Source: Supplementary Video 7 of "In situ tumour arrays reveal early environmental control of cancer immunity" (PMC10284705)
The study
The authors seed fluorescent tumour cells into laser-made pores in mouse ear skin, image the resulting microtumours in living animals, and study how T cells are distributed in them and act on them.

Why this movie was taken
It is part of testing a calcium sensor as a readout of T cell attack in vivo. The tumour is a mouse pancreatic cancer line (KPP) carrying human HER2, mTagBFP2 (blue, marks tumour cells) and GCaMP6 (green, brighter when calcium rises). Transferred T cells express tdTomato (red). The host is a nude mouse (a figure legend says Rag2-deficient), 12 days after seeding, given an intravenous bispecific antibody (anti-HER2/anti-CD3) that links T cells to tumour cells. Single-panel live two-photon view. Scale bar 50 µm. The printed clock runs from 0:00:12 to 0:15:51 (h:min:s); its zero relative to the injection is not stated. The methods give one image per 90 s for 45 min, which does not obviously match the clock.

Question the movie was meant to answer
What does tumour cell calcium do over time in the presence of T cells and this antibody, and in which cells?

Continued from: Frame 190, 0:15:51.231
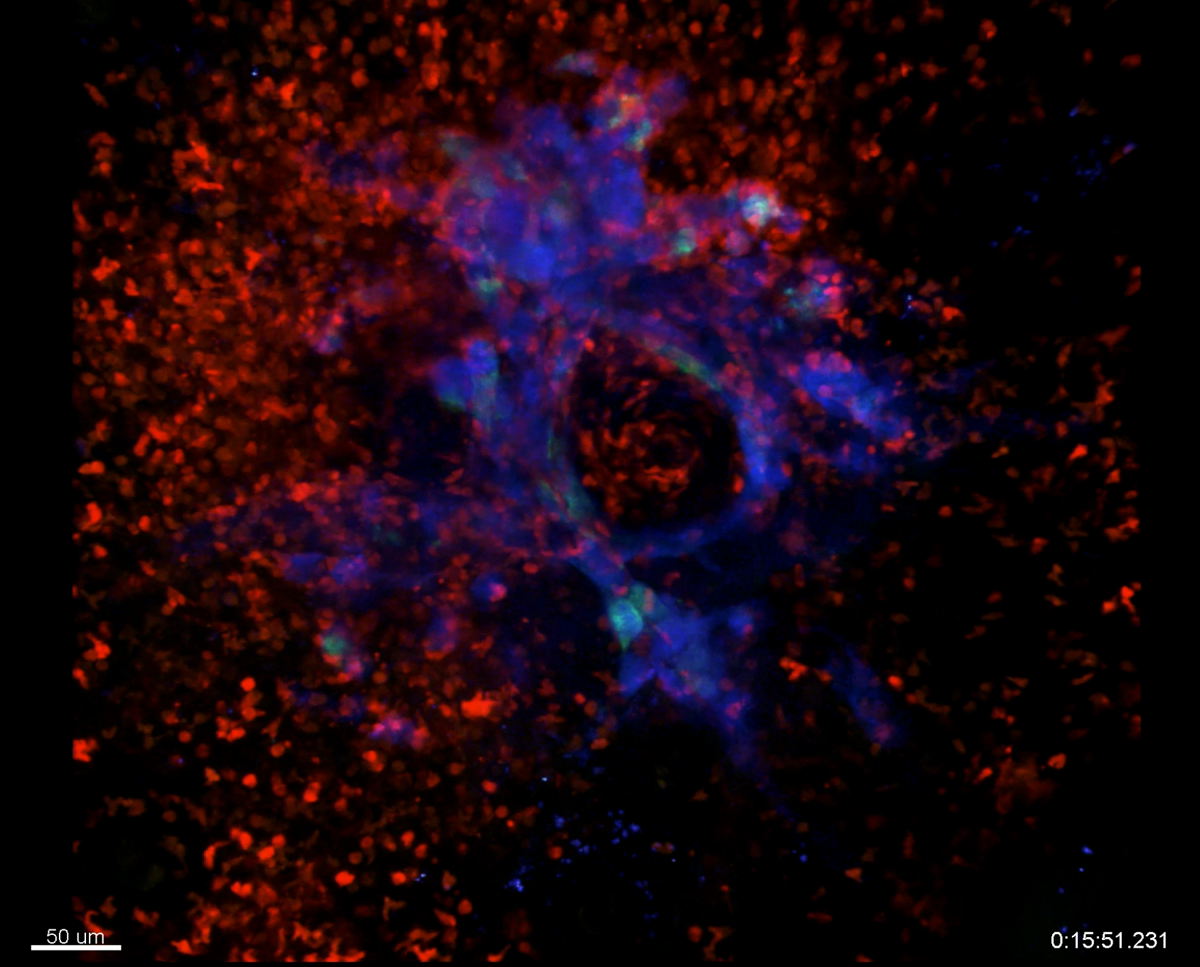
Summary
The bispecific antibody can bridge T cells to HER2-bearing tumour cells. In melanoma, perforin from such contacts causes calcium rises lasting about 30 s (median), and most targets survive a single one (PMC8410835). T cells already infiltrated this tumour densely on one flank at 0:00:12 and mostly shifted locally: tracked cells moved under 1 µm between images and about 2–3 µm over 5 min (medians).

Tumour cells fired and recovered asynchronously. The rounded cell beside the smaller hollow fired about eight times; its sixth strong rise, at 0:12:30, began at its outer end. Two neighbouring teardrop-shaped cells fired at different times. Neighbours sometimes fired together: the cluster's lower edge by 0:08:20 and the upper rim of the large hollow at 0:11:28. One isolated tumour cell among T cells fired at 0:00:50, 0:03:45, 0:10:50 and most intensely at 0:12:30, dimmed by 0:13:21, and rose again by 0:14:11 and 0:15:51.

The cells followed most closely kept mTagBFP2, and the overall tumour architecture persisted. The movie holds 26 images, each shown for about 37 s of clock. About four-fifths of the rises, counted pixel by pixel, occupy one image, so they last under about 75 s if the clock is right; the 90 s interval in the methods would allow longer rises. Shorter pulses or dips could be missed.

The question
The movie answers what calcium does: it rises repeatedly and mostly transiently in changing subsets of tumour cells. Compare 0:00:12, 0:04:22, 0:08:45, 0:12:30 and 0:15:51. The cells involved include cluster cells, elongated strand cells, teardrop-shaped cells and isolated cells among T cells. Apparent sustained rises ended or fluctuated, and none visibly led to lysis. Sixteen minutes is too short to judge death: in the companion organoid positive control, propidium iodide entry builds over hours.

The companion movies help with cause. The same tumour, with T cells but no antibody in the caption, shows roughly five times fewer new rises per image and several cells that stay bright. A tumour without T cells shows almost none. This supports T cells and antibody as the main drivers, although it is one tumour per condition, the recording order is not stated, and display settings may differ.

Within this movie, firing was about three times commoner in the T cell-richest quarter of the tumour than in the poorest. However, shifted T cell maps gave nearly as strong a link, so this is a coarse regional trend, and cells in sparse areas also fired. No T cell arrival could be matched to a rise; T cells touching the isolated cell and the upper teardrop cell were there before they fired. Crowding and depth leave individual hits unproven.

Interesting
1. The rounded cell repeatedly raises calcium at its outer end, as at 0:12:30, before its body in some episodes. T cells lie along that end throughout and hardly at all on the side facing the strand, so a lasting contact delivering repeated hits is plausible, as is a local release site. The recurrence and the adjacency are fairly certain; the cause is not. Fast three-dimensional imaging with a membrane-damage dye and perforin-deficient T cells would help separate these.

2. Elongated tumour cells lining the large hollow sometimes fire as nearly continuous stretches, at 0:11:28 and partly at 0:12:30. Gap junctions or released ATP could couple them, though a shared trigger is possible. I am moderately sure they fire together and unsure of coupling. Faster imaging during gap-junction or ATP-receptor blockade, with and without T cells, would test it.

3. tdTomato cells inside the large hollow keep a curved, concentric arrangement in all five frames, while the individual bodies shift and are replaced about as fast as T cells elsewhere. This makes them mostly live T cells, with static hair autofluorescence at most a minor part. They may be following the wall of a follicle or pore. A follicle marker, collagen imaging and longer T cell tracking would test this.

